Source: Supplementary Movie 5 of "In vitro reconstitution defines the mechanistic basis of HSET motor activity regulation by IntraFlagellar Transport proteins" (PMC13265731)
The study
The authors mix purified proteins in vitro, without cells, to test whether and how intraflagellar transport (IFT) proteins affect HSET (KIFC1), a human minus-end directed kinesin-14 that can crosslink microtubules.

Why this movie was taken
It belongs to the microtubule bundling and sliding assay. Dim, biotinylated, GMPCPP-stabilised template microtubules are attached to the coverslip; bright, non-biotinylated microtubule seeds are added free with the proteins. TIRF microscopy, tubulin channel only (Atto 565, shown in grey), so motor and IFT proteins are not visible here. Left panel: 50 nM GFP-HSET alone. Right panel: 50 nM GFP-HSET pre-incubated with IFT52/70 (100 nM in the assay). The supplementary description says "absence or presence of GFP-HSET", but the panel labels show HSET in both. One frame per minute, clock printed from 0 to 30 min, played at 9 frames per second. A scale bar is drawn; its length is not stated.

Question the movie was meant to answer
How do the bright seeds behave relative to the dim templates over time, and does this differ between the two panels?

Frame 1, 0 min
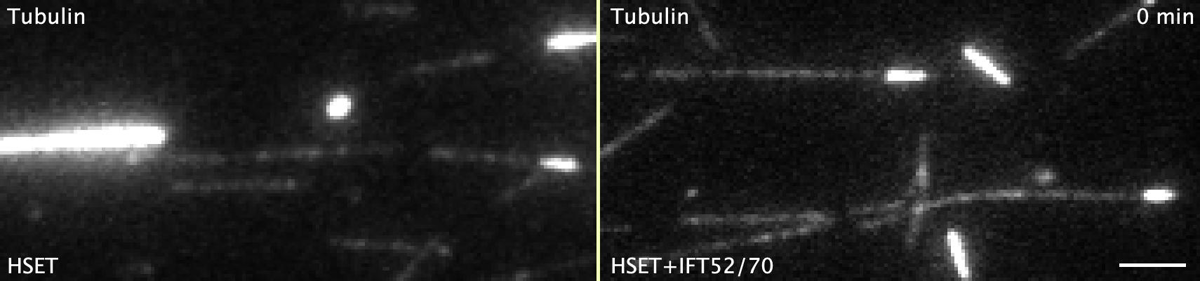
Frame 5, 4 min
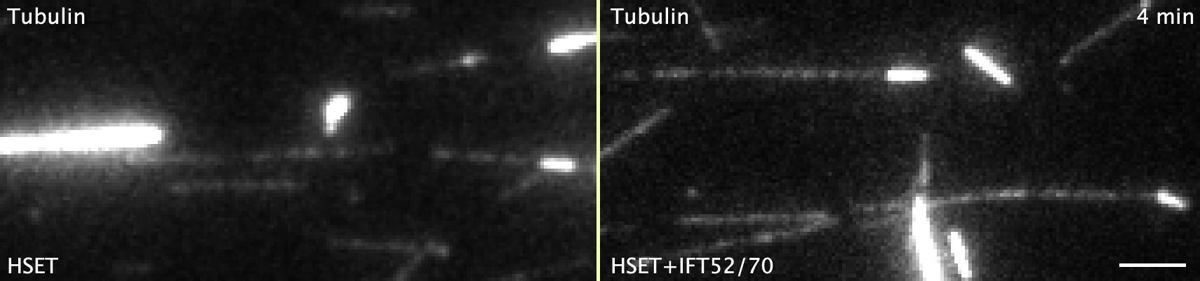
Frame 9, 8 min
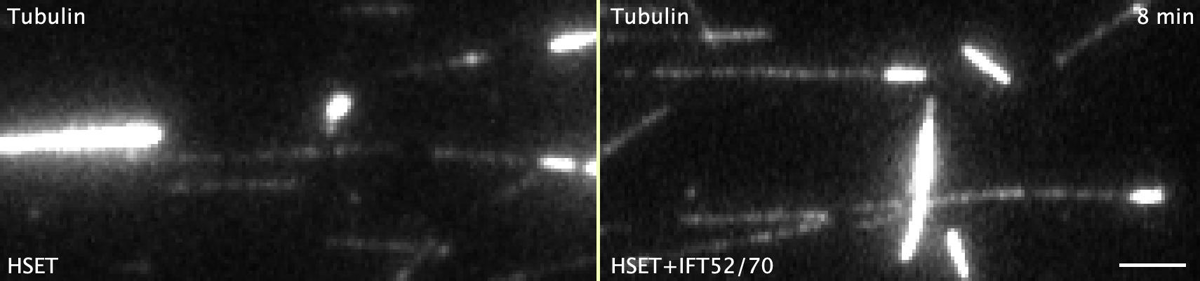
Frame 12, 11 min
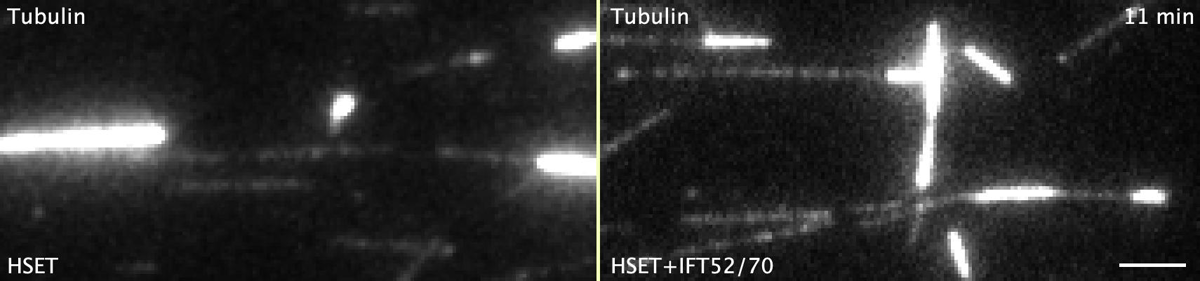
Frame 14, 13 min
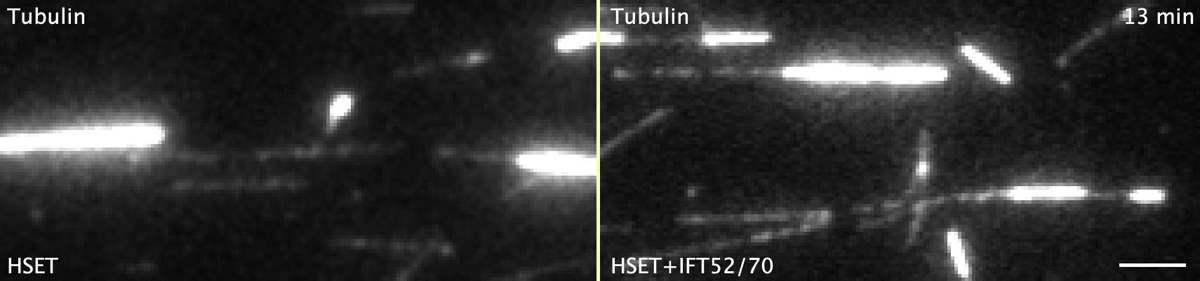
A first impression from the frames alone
A tip-hinged seed swings from overhanging its template to lying back along it, then stays locked: a possible antiparallel-to-parallel flip. Seen: the short seed juts beyond the template end at 4 min, points steeply away from it at 7 min, and at 8 min lies back over the template, where it holds its place for the rest of the movie. It ends further inward than at 0 min, opposite to the direction in which a later seed slides on the same template. Inference: a hinge rotation of nearly half a turn explains this better than backward sliding. Known: a minus-end motor that slides antiparallel microtubules should leave the two minus ends overlapping last. If so, hinging there and folding back would turn an antiparallel pair into a parallel, minus-ends-together pair that kinesin-14 holds statically. Slide, hinge, fold, lock would be a simple route to sorted, pole-like bundles. The notes record the pivoting but not this polarity consequence.

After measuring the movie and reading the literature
Seed pivots at template tip, folds back, locks
In one of three filmed arrivals at the end of a fixed microtubule, a short microtubule carried by the motor HSET swivelled about that end for several minutes, then lay back along the fixed one and stopped moving, so it may have turned from the opposite to the same direction, although its direction was not marked.

Whether the seed reversed its polarity could not be tested: no microtubule here is marked, and the indirect test I tried did not support it. What is seen is narrower, and real.

HSET slides antiparallel microtubules. In the right panel, a 1.5 µm seed lies at the outer end of the lower template. At 0 min it overhangs the tip; the GFP-HSET channel of the same field, movie 4, marks only the inner micrometre. From 1 to 7 min one end stays at the tip while the rest points backward, up, outward and up again, fading as it leaves the TIRF field. The first reader described one swing; it is repeated swivelling. At 8 min it lies back on the template, flush with the tip, and its inner edge is in place whenever it can be seen until 30 min. There is no drift, and both channels agree.

How often? In 1 of 3 clear arrivals at a tip. A second seed at the same tip was still pivoting at the end, and a bundle at another tip was captured by a neighbouring template. A further candidate nearly vanishes at the key moment. No seed reaches a tip with HSET alone, so IFT52/70 cannot be credited.

Did it flip? The tip carries a permanent HSET cap, and the paper shows HSET-IFT52/70 gathering at minus ends. A second seed slides towards it with HSET at its trailing end, as an antiparallel seed should. A seed expelled this way and folded about its last contact would become parallel, and parallel pairs are static under other kinesin-14s. Against this, the HSET gradient on the folded seed disappears once the tip cap is subtracted, and a static seed elsewhere shows no gradient towards its template's HSET-capped end. Outward sliding rests on two frames. Lengths before and after differ slightly, so replacement is not fully excluded, and a motor-rich tip could simply jam the seed. I put the flip at about 60%, the hinge and fold-back at about 90%.

The paper's text, sliding methods and Figs. 3, 4, 5 and Supplementary Fig. 2 do not report this; stills every 5 min hide it. The nearest work I opened shows dynein-driven microtubules sliding to a track's end and swivelling there. What is left as new is a single fold-back into a stationary pair, with HSET. Two older kinesin-14 sorting papers could not be read. I class it as a new case of a known kind, worth a faster, polarity-marked repeat.

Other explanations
1. Fold-back real, but the hold is not a parallel lock: jamming by dense tip HSET, or sticking (about 20%). For: the HSET gradient is no more than the existing tip cap. Against: HSET covers the whole overlap, and the seed was in place after a longer seed passed over it.

2. Seed parallel from the start, held by its minus end and fluctuating (about 10%). For: outward motion rests on two frames (0 and 1 min). Against: at 0 min HSET marks a partial overlap with a free overhang, and a minute later only the end is attached.

3. Replacement by another seed between 7 and 8 min (about 7%). For: a one-minute gap, and 28 versus 32-35 px half-maximum length. Against: near-equal length at a fixed threshold, and the new position is flush with the hinge point. The tip HSET spot persists, but the template's own cap would persist anyway.

4. Backward sliding without turning (about 3%). Against: end-tethered at many angles over seven frames, and overlap lost before it was regained.

5. Drift, splice or display artefact (<1%): excluded by registration and second channel.

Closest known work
NEAREST: PMC3762337 (opened), dynein. Transport microtubules slide to the end of the track microtubule and swivel around an end point; polarity marks show antiparallel sliding (18 of 21). Same: slide, tether, swivel. Left as new: HSET as the motor, and the fold-back into a stationary pair, not described in the passages read.

PMC5216134 (opened), kinesin-14 KlpA: antiparallel cargo slides; parallel cargo is static with motor gathering at minus ends, as also cited for Ncd. No conversion described in the passages read; the motor gradient it reports was not demonstrated here.

PMC5992172 (opened), Ncd: antiparallel slides, parallel is statically crosslinked. Swivelling is mentioned only in Methods.

PMC6037785 (opened), HSET: clusters dwell at minus ends and build asters; cites locked parallel bundles. Not resolved for one pair.

PMC7244531 (opened), Ncd: parallel lock; its 'flips' go around the template, not end over end.

PMC6533735 (opened): pivoting into antiparallel bundles in yeast, the opposite outcome.

Not readable: Braun et al. 2009 (Klp2 'parallel bundles by an ATP-dependent sorting mechanism') and Fink et al. 2009 (Ncd), seen only as references (search). Either may already show this step.

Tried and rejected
- HSET gradient as a polarity marker: rejected after cap subtraction and the static-seed control. A first attempt at that control missed the seed because of wrong coordinates and was repeated correctly.
- 'No motor band at the free end': true for frames 9-16, but an inner-end excess appears in frames 29-31, confounded by the second seed. Not used.
- Upper-left seed as a second case: overhangs to x about 805 at 7 min, almost invisible at 8-10 min, flush at 700-770 from 11 min. Replacement not excluded; not counted.
- Second seed: pivots but does not lock by 30 min. Whether its end still overlaps is unclear: a leg of about 70 px plus 34 px overlap equals its length, while the fall in glow suggests end-only attachment.
- HSET-alone comparison: one bright object swings a short tail, not on a visible template end; no tip arrivals, so no control.
- Integrated tubulin brightness as an identity test: defeated by saturation and TIRF height.

